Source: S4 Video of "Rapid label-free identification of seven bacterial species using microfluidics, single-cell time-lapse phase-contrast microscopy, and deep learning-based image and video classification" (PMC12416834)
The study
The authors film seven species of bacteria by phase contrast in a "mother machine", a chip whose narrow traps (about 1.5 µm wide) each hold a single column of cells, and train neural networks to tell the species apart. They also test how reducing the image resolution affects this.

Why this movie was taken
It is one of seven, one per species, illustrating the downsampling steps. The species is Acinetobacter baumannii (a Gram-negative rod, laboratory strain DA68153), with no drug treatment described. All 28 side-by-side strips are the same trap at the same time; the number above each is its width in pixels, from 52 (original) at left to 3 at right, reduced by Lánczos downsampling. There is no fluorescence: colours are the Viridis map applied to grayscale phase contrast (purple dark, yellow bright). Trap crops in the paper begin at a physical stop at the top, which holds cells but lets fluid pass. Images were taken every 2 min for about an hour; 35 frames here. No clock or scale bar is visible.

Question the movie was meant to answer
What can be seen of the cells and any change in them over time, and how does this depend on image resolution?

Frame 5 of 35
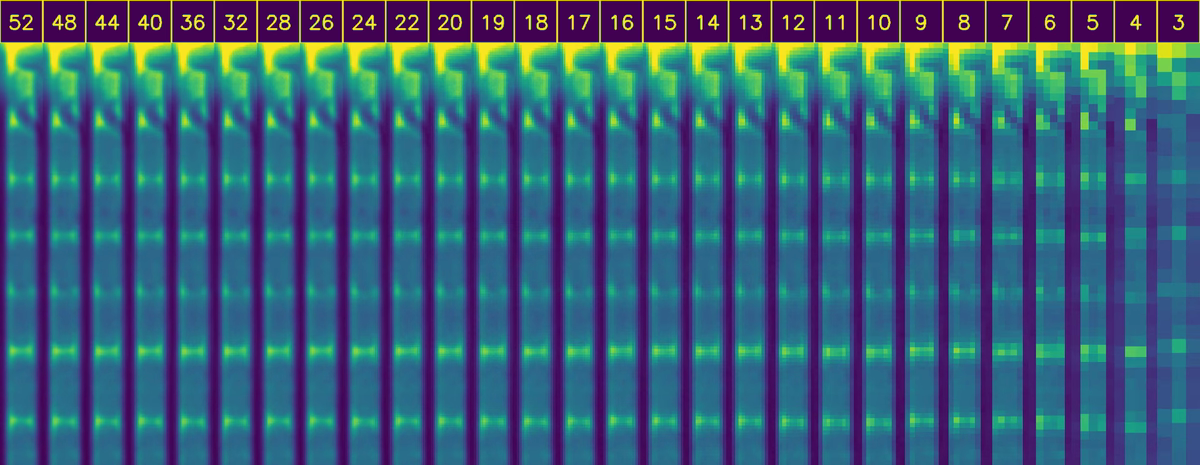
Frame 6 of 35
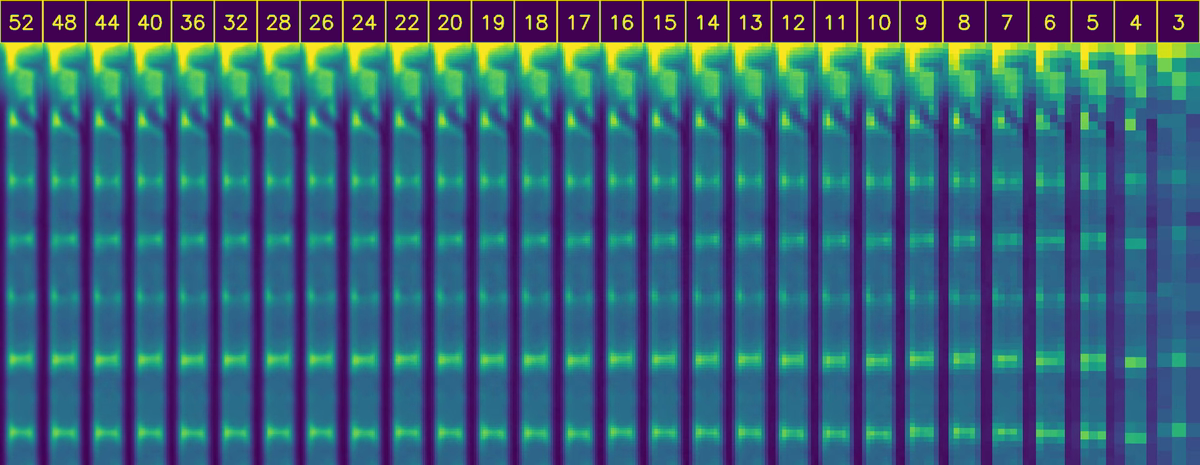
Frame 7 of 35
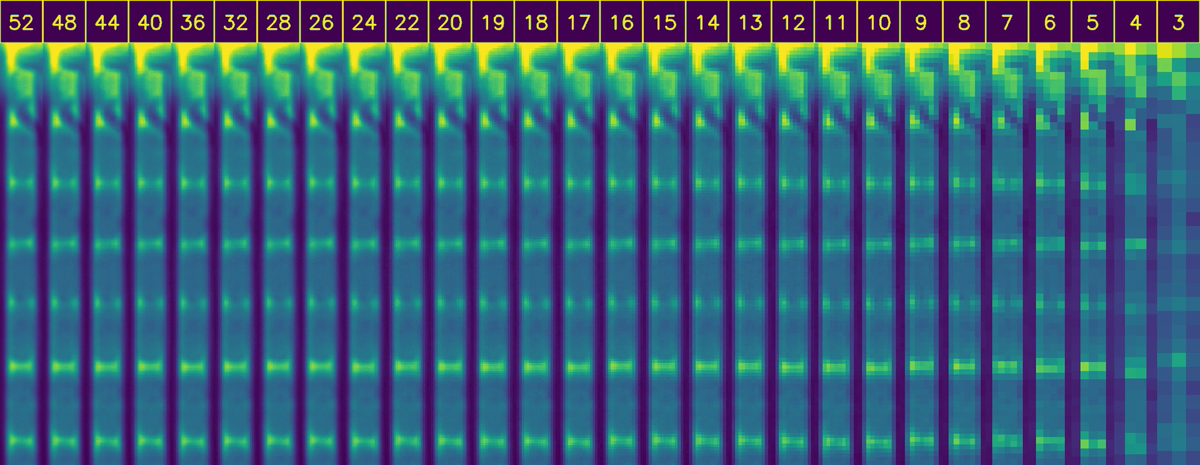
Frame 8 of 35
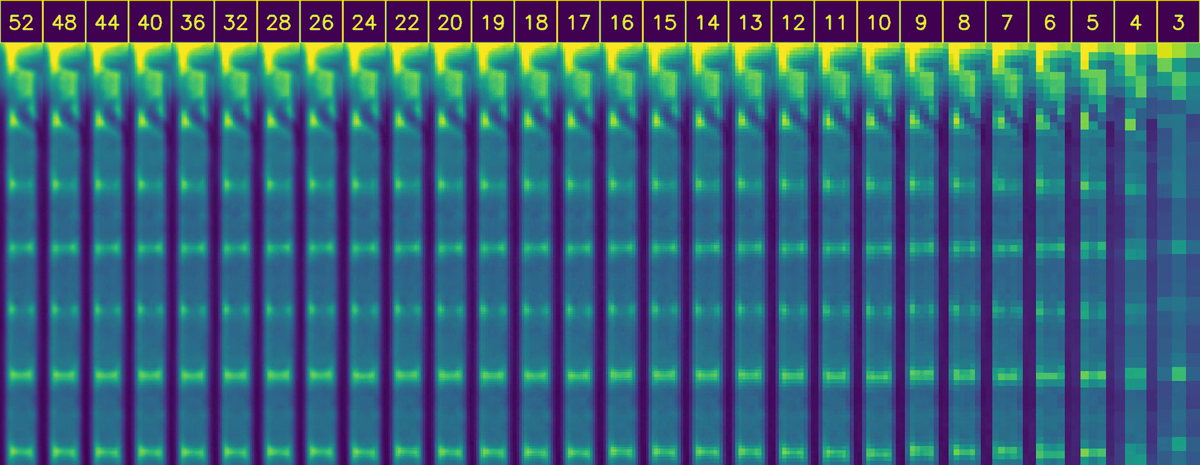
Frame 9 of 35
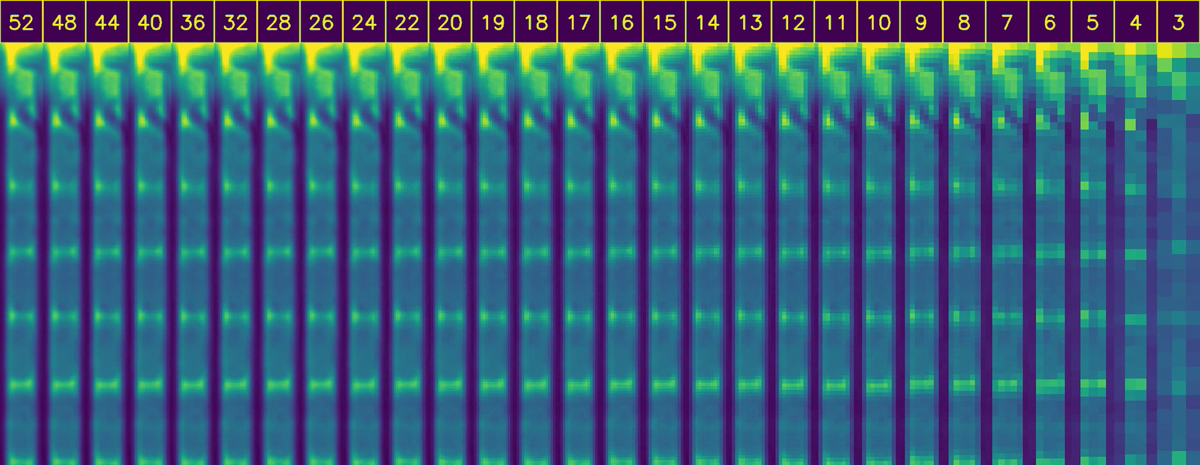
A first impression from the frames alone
Dark bodies sit in mirror-image positions in two sister cells and end beside the new poles. Seen: the neighbour carries a dark patch about 60% of the way along, just open-endward of its later division site. The innermost cell carries one just stop-ward of its own site, clearest from about frame 9. Measured from the pole the sisters share, both bodies lie just past midcell, in the old-pole half. The neighbour's body is present before constriction is visible there. After division it stays close to the new pole while the cell grows, so it may hold a nearly fixed distance from that pole and not a fixed fraction of the cell. Inference: mirror placement suggests positioning by cell polarity or chromosome layout, perhaps of a storage granule, and would send both bodies to the old-pole daughters. With two cells, chance is a real alternative, as is a dark phase fringe next to a bright septum, although that would not explain presence before the septum.

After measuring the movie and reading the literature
Dark specks stay beside bacterial cell ends
In one Acinetobacter trap, two sister cells each carried a small dark body that ended up beside a newly made cell end and stayed about the same distance from it, but one mirrored pair (1 of the 2 pairs that could be scored) cannot be told from coincidence.

What cannot be shown comes first. Whether sister cells place these bodies in mirror image by rule needs many sister pairs, and this trap offers two that can be scored: one is mirrored, the other is not. DNA and inclusion stains and focal stacks do not exist here, so mechanism and chemistry are untested.

The objects themselves are real. Body A, in the innermost cell, is found in 27 of 27 frames from 9 to 35, always right of centre; body B, in its sister, is firm from frame 12. Just before division they lie at 0.64-0.68 and 0.58-0.62 of cell length from the shared pole, each slightly past its own division site. Each then goes to the old-pole daughter and sits beside the new pole. From frame 21 to 35 both keep a near-constant distance, 6.7 and 7.2 px; proportional growth would take B to 10.7 px, against 8 observed.

Several measurements cut against a stronger reading. Seven pixels is also where a normal phase fringe falls. Early B is no darker than ordinary cell texture and jumps 11 px between frames 8 and 9; A is missing in frames 4-6. One septum with no assigned body is also moderately one-sided, and one-sided septa are nearly as common in K. pneumoniae (26% of septum-frames) as here (29%). A simple fringe still does not explain A's off-axis place, or B being distinct while its septum is faint.

The second pair: body C hugs the shared pole while D, a weak patch in the sister, sits about a third along. If each near-midcell body falls on either side by chance, half of all pairs are mirrored. In the paper's Fig 2, another A. baumannii trap, one very clear body stays under one pole for all 36 frames through at least one further division, with no equal partner across the septum. That supports holding at the pole, not pairing.

The simplest account is a dense inclusion or aggregate near midcell, probably kept between nucleoids, that falls to one side of the septum and so starts life beside a new pole. E. coli protein aggregates are known to gather at midcell and poles by diffusion and nucleoid occlusion (PMC3636022); I infer the parallel. The source passages I read do not mention the bodies, although Figs 2 and 13 show them. What is new is small: a label-free view of a few such bodies in A. baumannii. Scoring sister pairs across the paper's many A. baumannii traps would decide the mirror question.

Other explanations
1. Phase fringe beside a bright septum alone (about 8% for A and B). For: the offset equals the fringe distance; s34 is also somewhat one-sided without an assigned body; K. pneumoniae shows one-sided darkness in 26% of septum-frames. Against: A is off-axis in 27 of 27 frames; B is distinct at f12-13 while its septum is faint; dark depth is more than twice that on the other side.
2. Polarity- or chromosome-tethered placement giving a mirror rule (about 10%). For: A and B both lie just past their sites in the old-pole half. Against: C/D not mirrored (1 of 2 pairs); no equal partner across the Fig 2 septum.
3. Nucleoid or general cytoplasmic texture (about 12% for late A and B; likely for early A, early B and D). For: E. coli and K. pneumoniae show more interior dark minima (7.0 and 6.3 per frame against 3.9). Against: late A and B are compact and much deeper (-6 to -9).
4. Envelope fold, surface material or out-of-focus dirt (about 10%). For: A is near the wall and no focal stack exists. Against: A and B move with cells and septa.
5. Video compression or resampling (below 1%). Against: present in the average of eight strips for over 20 frames.

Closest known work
Nearest opened: PMC3636022 (passages). E. coli protein aggregates accumulate at poles and mid-cell by diffusion with nucleoid occlusion. Same: mid-cell and polar positions. Differs: fluorescently tagged aggregates, E. coli; no mirror claim in the passages read. What is left as new is only the label-free sight of similar behaviour for a few bodies in A. baumannii, chemistry unknown.
PMC8576328 (opened, passages): polyP accumulates in A. baumannii; no positions or lineages in the passages read.
PMC9430702 (opened, passages): A. baumannii ppk1 mutant; no granule position in the passages read.
Not opened, abstract excerpts only: PMC4123723 (aggregating proteins go polar by nucleoid occlusion); PMC9239181 (evenly spaced polyP granules in starved P. aeruginosa); PMC3556143 (PHB granules attached to the nucleoid); PMC3195709 and PMC9618324 (Acinetobacter wax ester storage).

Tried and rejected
Fringe alone: compared dark depth on both sides of each tracked septum; judged insufficient for A, B and C, though s34 and some untracked septa are also one-sided. Fraction-of-cell scaling: disfavoured for B (10.7 px predicted, 8 observed). Automatic linking gave wrong jumps for C's early frames, D and E, so C and D were followed by reading per-frame detections; D is weak. One-sided septal darkness as specific to A. baumannii: rejected, K. pneumoniae has 26% against 29%. Seven searches (24-26, 30, 31, 35, 37) gave no report of mirrored inclusions in Acinetobacter; that covers titles and abstracts only.

